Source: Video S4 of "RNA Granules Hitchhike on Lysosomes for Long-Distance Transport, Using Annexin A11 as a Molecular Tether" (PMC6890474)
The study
The authors use live imaging, proximity-labelling proteomics and in vitro assays to study how RNA granules are transported in cells, and test the part played by annexin A11 (ANXA11), a protein mutated in some cases of ALS.

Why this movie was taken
It shows axons of living cultured rat cortical neurons expressing wild-type ANXA11, without heat shock as far as the text says. There are two panels, left and right, each with four horizontal strips: ANXA11 (green, mEmerald tag), LAMP1 (magenta, HaloTag; the authors call all LAMP1-positive vesicles lysosomes), an RNA granule protein (red; G3BP1 on the left, TDP43 on the right, probably both mCherry-tagged) and the merge. White arrowheads under the merge are the authors' marks. The printed clock runs from 00:00:00 to 00:05:25; read as h:min:s, this is about 5 s per frame, although the methods give 100 ms per frame for axon movies in general. Scale and direction of the cell body are not given.

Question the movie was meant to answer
Where are the three labels in each axon relative to one another, and how does each behave over time?

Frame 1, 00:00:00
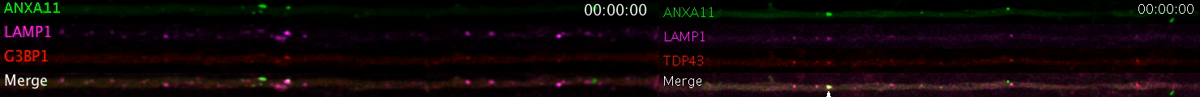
These axons carry RNA far from the cell body, packaged with proteins such as G3BP1 or TDP43 into granules that have no membrane of their own. Lysosomes are membrane-bound, and in many neurons they travel along microtubules on kinesin and dynein. ANXA11 could in principle join the two: its annexin repeats bind acidic phospholipids with calcium, and its disordered N-terminus resembles those of proteins that condense into granules. The movie tests whether the three labels sit together and, if so, whether they move together.

At the start, ANXA11, G3BP1 and TDP43 are mostly spread faintly through the axoplasm, with a few concentrated foci. In the G3BP1 axon, LAMP1 vesicles are scattered along the shaft; one bright vesicle coincides with a compact G3BP1 focus, with ANXA11 at its edge, whereas a smaller vesicle nearby has little of either. The brightest ANXA11 cluster lies beside the strongest LAMP1 signal rather than wholly on it, so association is selective. In the TDP43 axon, the arrowhead marks a focus containing all three labels.

This overlap fits a granule docked on a lysosome, but separate structures closer than the resolution limit, or bleed-through from bright LAMP1, could look similar. Shared movement would be stronger evidence, and one frame cannot show it.

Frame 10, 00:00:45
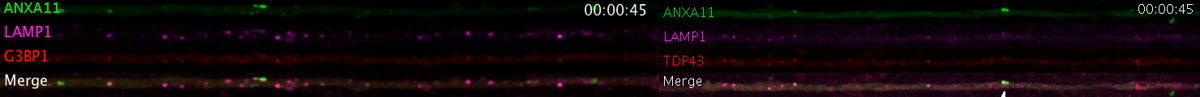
The TDP43 axon now shows shared movement: the arrowheaded focus runs one way along the shaft, almost stalling at 10–15 s, and by 0:45 lies beside a stationary ANXA11 focus. LAMP1 and TDP43, though fainter, stay with ANXA11 during much of the run, as expected if a lysosome carries a granule. Such a directed run with a stall suggests a microtubule motor rather than diffusion; without knowing axon polarity, kinesin and dynein cannot be distinguished.

In the G3BP1 axon, a compact structure with all three labels, probably the vesicle noted at the start, runs the same way on screen and is far along the shaft by 0:20. The large ANXA11 cluster and many LAMP1 vesicles stay put, so ANXA11 accumulation does not by itself ensure transport.

Co-movement makes chance overlap unlikely. However, a later LAMP1–TDP43 spot travels with little visible ANXA11, so either ANXA11 there is scarce or LAMP1 bleed-through mimics TDP43.

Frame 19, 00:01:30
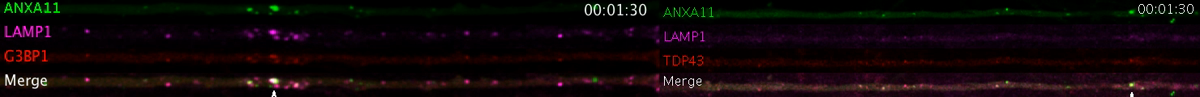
The G3BP1 axon now gives the clearest case of joint transport: a large LAMP1 vesicle carrying ANXA11 and a distinct G3BP1 focus enters by 1:05 and runs steadily along the shaft to 1:15. It then slows, and by 1:30 it overlaps the cluster of ANXA11 and LAMP1 vesicles. The three signals advance and slow together, as expected of a granule physically attached to a lysosome. Crowding or a change in motor engagement probably slows it; fusion or cargo transfer cannot be inferred from the overlap. The large ANXA11 focus of that cluster, still until 0:55, shifts a short way forward by 1:05 and rests again before the carrier arrives, so it is not permanently anchored and the carrier did not push it.

In the TDP43 axon, the arrowheaded focus separates from the stationary ANXA11 focus at 0:50, so the two were neighbours rather than one structure. It creeps, speeds up to about 1:15, then nearly stops by 1:20–1:30. This go-and-pause pattern without reversal fits intermittent motor transport. ANXA11 stays prominent throughout, but LAMP1 and TDP43 are faint, making this weaker evidence for a three-part complex than the G3BP1 carrier.

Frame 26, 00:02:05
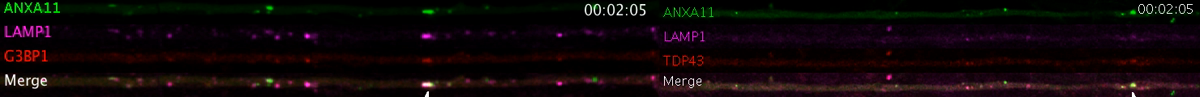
The large G3BP1 carrier pulls clear of the stationary cluster, so the earlier overlap was a slow passage, with no sign of a lasting merger. It creeps out until 1:40, runs fastest between 1:50 and 1:55, then halts by 2:00 and is still there at 2:05. LAMP1, ANXA11 and G3BP1 start, run and stop together, so the attachment survives both crowding and rapid transport. This stop-and-go run probably reflects changing motor engagement or local obstacles.

The compact ANXA11 focus it passed stays behind, beside a LAMP1 vesicle rather than squarely on it and with little G3BP1. Concentrated ANXA11 alone therefore does not define a granule-bearing lysosome. The carrier stops where a small ANXA11 spot and a LAMP1 vesicle already lay; they are now hard to separate, but fusion is not shown.

In the TDP43 axon, the arrowheaded focus remains paused. A new LAMP1–TDP43 spot lies just off the shaft without clear ANXA11, so it says little about transport in this axon.

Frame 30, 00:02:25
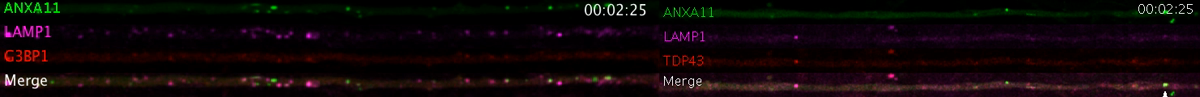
The G3BP1 carrier restarts as a unit. It stays paused through 2:10, moves slowly by 2:15, then runs about four times farther by 2:20. By 2:25 it is no longer visible, most likely having left the field at that speed. LAMP1, ANXA11 and a dimmer G3BP1 signal travel together, so the attachment survives another stop and acceleration, probably as motors re-engage or an obstacle clears. ANXA11 sits slightly toward the leading side even during the pause, so movement between channel exposures cannot explain the offset. A smaller forward shift is seen on most other ANXA11-bearing lysosomes in this axon, still or moving, but not in the TDP43 axon. Channel misalignment is therefore the simpler explanation for most of it, with little need for a polarised lysosome. A small LAMP1 vesicle and a weak ANXA11 spot remain near the stopping place, arguing against complete fusion there.

In the TDP43 axon, the arrowheaded focus makes a shorter run after 2:10 and stalls by 2:20–2:25; its LAMP1 and TDP43 remain faint. A LAMP1–TDP43 spot appears at 2:20 and runs the same way without clear ANXA11, renewing the choice between scarce ANXA11 and bleed-through.

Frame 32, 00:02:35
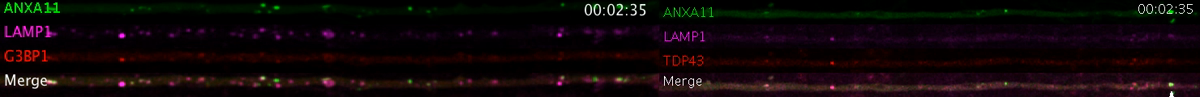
The G3BP1 axon now carries two successive lysosomal carriers in the same direction as the earlier one, and they differ in composition. The first, a bright LAMP1 vesicle with a compact G3BP1 focus, covers more ground after 2:30 than before, yet has no clear ANXA11; a small ANXA11 spot lies just ahead of it on the shaft. Either its granule is held with little tagged ANXA11, or LAMP1 bleed-through mimics G3BP1. A bright mid-shaft vesicle has less than half as much G3BP1 relative to its LAMP1, so leakage of a fixed fraction of LAMP1 cannot account for all of the carrier's signal.

The second carrier has all three labels, with ANXA11 slightly on the leading side. Still lysosomes in this axon show a similar shift, so channel misalignment is a more likely cause than movement between exposures.

Farther along, an ANXA11 focus advances quickly, then slows, with only faint LAMP1 beside it, so ANXA11 may also move on dim carriers.

In the TDP43 axon, the arrowheaded focus only creeps. The LAMP1–TDP43 spot speeds up after 2:30, still without clear ANXA11.

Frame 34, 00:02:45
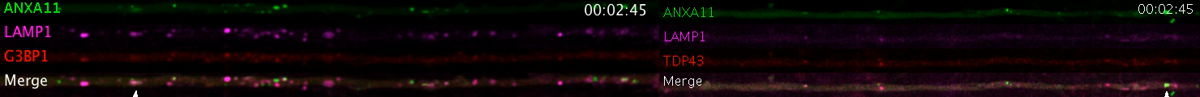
The two successive carriers in the G3BP1 axon now change speed independently. The leading LAMP1–G3BP1 vesicle covers more ground after 2:40 than before, still without clear ANXA11. The arrowheaded three-label carrier runs fast to 2:40, then covers about half that distance by 2:45. Opposite changes on one shaft suggest that each lysosome's own motors or local obstacles set its pace, not bulk flow.

The slowing carrier stays drawn out in LAMP1 alone, with a dimmer leading part, so blur or delay between channels is less likely to explain its shape. It is probably an elongated lysosome or two linked vesicles. G3BP1 stays with it but is now weak, and an ANXA11 spot at its edge may be a neighbour. Another bright LAMP1 vesicle follows, with little ANXA11.

In the TDP43 axon, the arrowheaded focus shifts slightly backward after 2:40, too little to establish a reversal. The LAMP1–TDP43 spot keeps moving, but dimmer.

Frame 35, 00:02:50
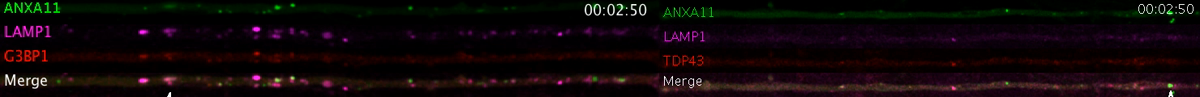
Three lysosomal carriers in the G3BP1 axon advance together but at different rates. The rearmost bright LAMP1 vesicle goes nearly twice as far as the arrowheaded one, roughly halving the gap between them, which fits each lysosome being paced by its own motors.

The leading LAMP1–G3BP1 vesicle keeps its compact G3BP1 focus as it draws level with a dimmer LAMP1 vesicle that was already there, on the other side of the shaft. The two stay distinct, so this looks like passing, not fusion. The dim vesicle also has a weak matching G3BP1 spot, as it did before the carrier arrived, so G3BP1 could sit on many lysosomes or a little LAMP1 could leak into that channel. However, the leader has over twice as much G3BP1 for its LAMP1 as a bright stationary mid-shaft vesicle, and a fixed leak cannot produce that difference. The leader still has no clear ANXA11, and the nearby ANXA11 foci lie ahead of it.

In the TDP43 axon, the LAMP1–TDP43 spot makes a long run without clear ANXA11. The arrowheaded focus edges forward again, so its earlier backward shift was probably wobble during a pause.

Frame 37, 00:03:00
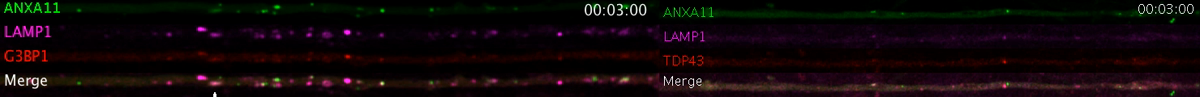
The lysosomes in the G3BP1 axon keep changing speed separately. The leading LAMP1–G3BP1 vesicle leaves the dim vesicle behind, confirming passing, not fusion. It passes the resident ANXA11 foci without clearly gaining ANXA11, and covers nearly twice as far after 2:55 as before. The trailing bright vesicle catches up with the arrowheaded carrier, then both slow sharply, still distinct on opposite sides of the shaft. A local obstacle or crowding could slow both; two similar pauses by chance remain possible. The pale overlap suggests that the arrowheaded carrier keeps some ANXA11, but its G3BP1 is weak. A small LAMP1 vesicle beside its 2:50 position stays put and also shows matching weak G3BP1, so bleed-through remains a concern.

In the TDP43 axon, the arrowheaded focus is gone by 2:55, probably having run out of the nearby field edge, though focus loss could look similar. The LAMP1–TDP43 spot speeds up and by 3:00 overlaps a stationary ANXA11 focus; this position alone does not show attachment or ANXA11 pickup.

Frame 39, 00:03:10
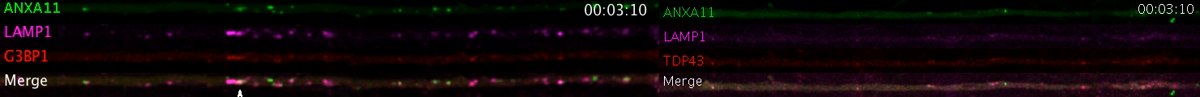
The arrowheaded G3BP1 carrier breaks away from its neighbour, then stalls, so their shared pause ended separately. It runs ahead until 3:05, then barely moves, while the trailing LAMP1 vesicle advances at a nearly constant pace and draws up behind it by 3:10. Each lysosome's motors probably still set its own pace. The two now touch end to end, but only the leading one has clear ANXA11, so there is no sign of mixing.

The stalled carrier's ANXA11 lies toward its front, although it has reached a resident ANXA11 focus that may add to this. Its G3BP1 is a little weaker than the trailing vesicle's, in proportion to its dimmer LAMP1, so this pair does not separate a real granule from LAMP1 bleed-through. The trailing vesicle overtakes a small ANXA11 spot without taking it along.

The LAMP1–G3BP1 vesicle far ahead runs on to 3:05, and by 3:10 probably lies over a stationary LAMP1 vesicle, which now looks brighter in both labels.

In the TDP43 axon, the bright LAMP1–TDP43 spot is gone from the ANXA11 focus by 3:05, while the focus remains: probably a passage, without visible ANXA11 pickup.

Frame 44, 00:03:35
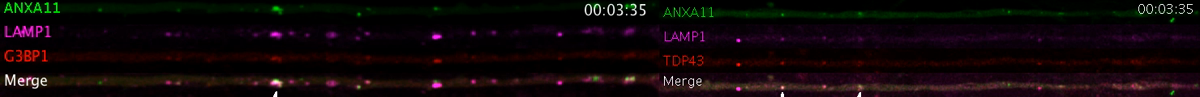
In the G3BP1 axon, the trailing LAMP1 vesicle overtakes the stalled carrier: they overlap at 3:15, with its body already toward the front, and are apart by 3:20, so their end-to-end contact was passing, not fusion. The vesicle runs on unevenly with G3BP1 but no clear ANXA11, while the carrier stays pale in the merge, so little ANXA11 was handed over. Different motor engagement on parallel tracks would allow this.

The carrier restarts after 3:25 and reaches the large resident ANXA11 focus by 3:35. ANXA11 looked weak on it at 3:30, so the strong overlap now comes mostly from that focus, which has shifted slightly forward; capture or nudging remains unresolved. Farther along, a very bright LAMP1–G3BP1 vesicle, probably the earlier leader by its brightness and pace, has emerged beyond the stationary vesicle at 3:15, runs fast and is gone by 3:30.

In the TDP43 axon, a new three-label focus appears at 3:15 and slows progressively, nearly stopping by 3:35, while a second speeds up behind it. Both are marked, and their opposite speed changes argue against bulk flow. A brighter LAMP1–TDP43 spot follows without clear ANXA11.

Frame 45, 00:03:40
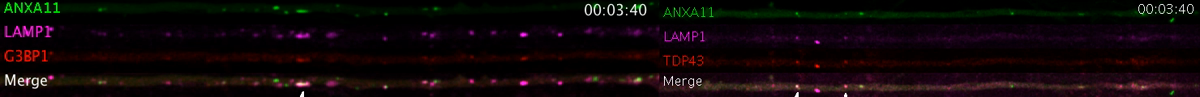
The marked G3BP1 carrier leaves the large resident ANXA11 focus, settling the question left at 3:35: the focus was neither captured nor pushed along, because it stays put as the carrier runs ahead. Away from it, the carrier still shows ANXA11, LAMP1 and a compact G3BP1 focus on the same body, so its ANXA11 was not just borrowed from the neighbour. Its ANXA11 is clearly stronger than before it reached the focus, while the focus is slightly dimmer, so some local pickup is plausible. G3BP1 peaks with the brightest LAMP1, so bleed-through is not excluded. A dim LAMP1 vesicle stays near the focus and probably contributed to the earlier crowded signal. The carrier's leading end now meets a small LAMP1 vesicle already there, so its drawn-out shape probably includes that neighbour; fusion is not shown.

In the TDP43 axon, the bright LAMP1–TDP43 spot makes a long run and now lies between the two marked positions, without clear ANXA11. The front ANXA11 focus has not moved back: it stays at its 3:35 position, and the front mark now points to a LAMP1–TDP43 spot with little ANXA11 that has been following it.

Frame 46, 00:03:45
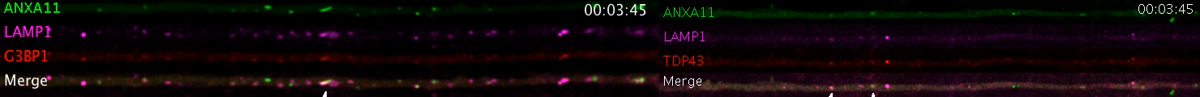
The marked G3BP1 carrier leaves behind the small LAMP1 vesicle its leading end touched at 3:40, so that contact was another passage, not fusion. It now abuts a larger, dimmer lysosome that has barely moved, and its body lies obliquely, as if it were skirting this neighbour on an adjacent track.

The run sharpens its composition: ANXA11 extends beyond the brightest LAMP1 on the leading side, and G3BP1 follows the tilted body while remaining weak on the large lysosome. That pattern favours a real G3BP1 granule over simple LAMP1 bleed-through, although dim LAMP1 gives less to bleed. The farthest ANXA11 may include a small focus that lay just ahead at 3:40, or be smeared by movement between exposures.

In the TDP43 axon, the bright LAMP1–TDP43 spot overtakes both marked positions, running about twice as far as the rear one, without clear ANXA11. The front mark is again on the ANXA11 focus, which has moved a little forward with matching TDP43 and faint LAMP1. The rear one advances faster, and visible ANXA11 is not required for fast transport here.

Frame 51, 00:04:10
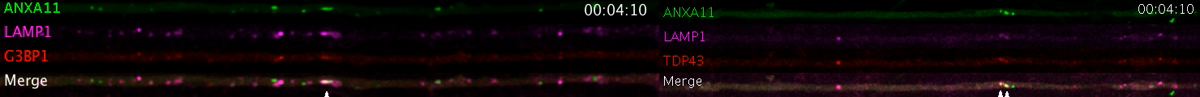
The marked G3BP1 carrier stops skirting the large lysosome. By 3:50 its body straightens along the shaft, and it stays put through 4:10 with ANXA11, LAMP1 and G3BP1 still together. Traffic continues: a bright LAMP1–G3BP1 vesicle, probably the same one throughout, advances unevenly behind it without clear ANXA11, so the pause is probably local. Near the far end, a bright LAMP1–G3BP1 vesicle overlaps a slow three-label carrier at 3:50 and is gone by 3:55. The carrier remains, advances by 4:00 with ANXA11 leading, then probably leaves the field: another passage, not fusion.

In the TDP43 axon, the rear marked focus catches the front one by 4:00. They then advance as a close, still distinct pair, slowing beside a resident ANXA11 focus. Their slightly varying gap argues against rigid linkage; a shared obstacle or loose tether is possible. Matching paired TDP43 spots at 4:05 strengthen the case for granules here. Another LAMP1–TDP43 spot runs over twice as fast, without clear ANXA11.

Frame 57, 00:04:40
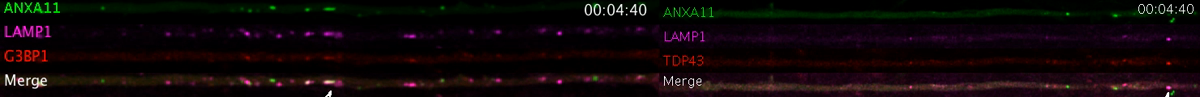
The marked G3BP1 carrier stays paused through 4:40, keeping its ANXA11 and LAMP1 with a weak G3BP1 signal. Traffic past it continues: the trailing LAMP1–G3BP1 vesicle overlaps it at 4:15, emerges ahead by 4:20 and runs far by 4:25, without clear ANXA11. The pause therefore probably reflects the carrier's own motors or tether, not a blocked axon.

In the TDP43 axon, the pair comes apart: the LAMP1–TDP43-rich member appears to overtake the ANXA11-rich one by 4:20, arguing against a lasting tether. The neighbouring ANXA11 focus, which had kept almost the same place since the start, also leaves. It edges forward at 4:15, and by 4:20 its site is empty and two small ANXA11 foci lie well ahead. A focus parked for over four minutes can therefore be mobilised; its departure as the pair arrives may be contact or coincidence.

The fast LAMP1–TDP43 spot reaches the ANXA11 foci at 4:30. By 4:35 one focus remains, while ANXA11 appears farther along, overlapping the spot. By 4:40 the spot has moved on and this ANXA11 stays behind. Brief co-transport is possible, but separate movement and chance overlap fit too; stable ANXA11 pickup is not supported.

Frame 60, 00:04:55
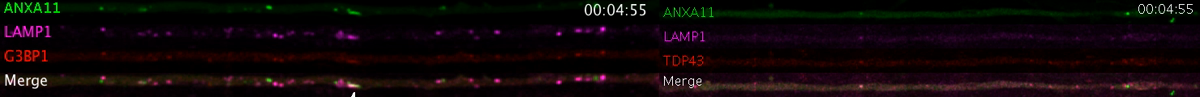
The marked G3BP1 carrier restarts and passes the large, dim lysosome it had abutted since 3:45, so that long contact was not fusion. It stays nearly still through 4:50, then is beyond this neighbour by 4:55, with bright LAMP1, G3BP1 and ANXA11 displaced together. The attachment thus survives a pause of about a minute, and motor re-engagement or loss of a tether probably frees it. G3BP1 moves with the carrier and remains weak on the large lysosome. A separate ANXA11 spot touches the carrier's rear at 4:50, but similar ANXA11 is behind the large lysosome at 4:55, so stable addition is not shown. Its leading tip now reaches a resident ANXA11 focus, which may exaggerate the forward offset.

In the TDP43 axon, the marked LAMP1–TDP43 spot creeps to 4:45, runs to the field edge by 4:50 and is gone by 4:55, without clear ANXA11. An ANXA11 focus draws close behind it at 4:45, probably the one I said was left behind, so that focus was likely only pausing.

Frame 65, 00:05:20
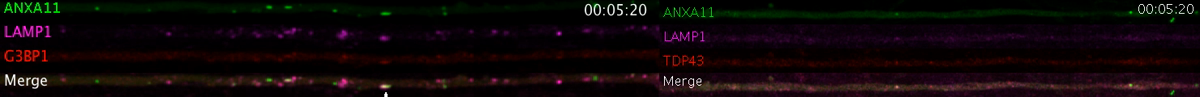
The marked G3BP1 carrier pauses again, then runs, and its granule survives both. It advances to 5:00, holds, slips slightly backward at 5:10 while the large lysosome behind it stays put, recovers by 5:15 and moves farthest by 5:20. LAMP1, G3BP1 and ANXA11 shift together throughout. Motors pulling against each other, or slack in a tether, could explain the small slip.

ANXA11 still leads when the carrier slips backward, so exposure delay does not explain its offset; still lysosomes in this axon show the same shift, so misalignment probably does. At 5:00 a small ANXA11 spot flanks the leading end; by 5:05 it is no longer separate. After the run, the faint resident ANXA11 focus reached at 4:55 is still in its old place and about as bright as before, so the carrier passed it without taking it along.

A very bright LAMP1–G3BP1 vesicle without clear ANXA11 reaches the field edge at 5:00 and is gone by 5:05.

In the TDP43 axon, an ANXA11 focus barely moves after 5:00, while a LAMP1–TDP43 spot without clear ANXA11 advances far behind it until 5:10.

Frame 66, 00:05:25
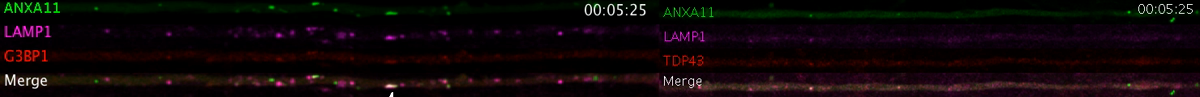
The marked G3BP1 carrier advances a little further, with LAMP1, ANXA11 and weak G3BP1 still together, so its granule stays attached to the end of the movie. Behind it, an ANXA11-rich body runs several times farther and passes a dim LAMP1 vesicle that stays put. G3BP1 signal travels with it, and its pale rear suggests some LAMP1 too, with ANXA11 extending ahead. A bright LAMP1 vesicle that lay in front now appears just behind, probably overtaken, although identities are uncertain in this crowd. An ANXA11 spot farther along stays beside its lysosome, so bulk flow did not carry the group.

The TDP43 axon changes little.

Overall, some lysosomes carry ANXA11 and G3BP1 together through runs, pauses and close passages, as expected if ANXA11 helps tether granules. The TDP43 evidence is weaker. Many LAMP1 vesicles move without clear ANXA11, so it is not needed for lysosome transport itself, and co-movement alone cannot show that it is the tether.

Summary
RNA granules have no membrane and probably travel by attaching to lysosomes that motors pull along microtubules; later work describes ANXA11 as the tether (PMC11928461). All clear long runs in each axon here go one way. In the G3BP1 axon, a LAMP1 vesicle carrying ANXA11 and G3BP1 runs, slows in a resting cluster, emerges, halts and restarts between 1:05 and 2:20, with its labels together. A second carrier, marked from about 2:40, stalls at 3:10, leaves a large ANXA11 focus by 3:40, pauses from about 3:50 to 4:50 and restarts by 4:55. It slips back slightly at 5:10 and still has all three labels at 5:25, though its G3BP1 is often weak. Other lysosomes pass it at 3:15–3:20 and 4:15–4:20 without visible fusion, so each lysosome's motors or local tethers probably set its pace.

In the TDP43 axon, the marked focus runs and pauses until it disappears by 2:55. Two later foci travel close together around 4:00–4:10, then separate by 4:20, as an ANXA11 focus parked there since the start also leaves. Many faster LAMP1–TDP43 spots lack clear ANXA11.

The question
The movie answers this partly. In the G3BP1 axon, ANXA11 and G3BP1 sit on or beside some LAMP1 vesicles and start, run and stop with them (1:05–2:20, 3:40, 4:50–5:25). Other ANXA11 foci rest for minutes, and many LAMP1 vesicles move without clear ANXA11. In the TDP43 axon, three-label foci also move (0:00–0:45, 3:15–4:10), but LAMP1 and TDP43 are often faint. Matching paired spots at 4:05 are the best TDP43 evidence.

G3BP1 is unlikely to be only LAMP1 bleed-through. Relative to LAMP1, it differs more than twofold between vesicles, and in the companion movie with mutant ANXA11 (R235Q) bright LAMP1 vesicles show almost no matching G3BP1, although display settings may differ. Bleed-through stays open for TDP43, whose brightest spots all sit on LAMP1. ANXA11 lies slightly ahead of LAMP1 on still and moving vesicles alike in the G3BP1 axon, but not in the TDP43 axon, so this is probably channel misalignment, not polarity. Co-movement supports attachment but cannot show that ANXA11 is the tether; that needs ANXA11 loss or mutation.

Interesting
1. The second G3BP1 carrier has about 1.6 times more ANXA11 signal after crossing the large ANXA11 focus (3:35–3:40) and keeps most of it, while the focus dims slightly. Lysosomes might collect ANXA11 on the way. Confidence is low to moderate, because focus changes or a small neighbouring spot could contribute. Test by photoactivating the resting focus and following the signal.

2. Fast LAMP1–G3BP1 or LAMP1–TDP43 vesicles without clear ANXA11 overtake ANXA11-bearing carriers (3:15–3:20, 3:45, 4:20). Tagged ANXA11 may slow lysosomes, or untagged ANXA11 or another tether may hold their granules. Their lack of clear tagged ANXA11 is fairly secure; their G3BP1 is likely real, their TDP43 is not certain. Test with single-label controls, a directly labelled RNA and speeds from many axons with and without ANXA11.

3. Some ANXA11 foci rest while carriers pass without lasting merger (1:30–2:05, 3:35–3:40, 4:55–5:20), yet can move: the large one shifted forward at 0:55–1:05, and one in the TDP43 axon left at 4:15–4:20 after over four minutes. They could be a paused condensate pool or docking sites. Their persistence is fairly sure; their nature is a guess. Test with photobleaching, RNA labelling and correlative electron microscopy.

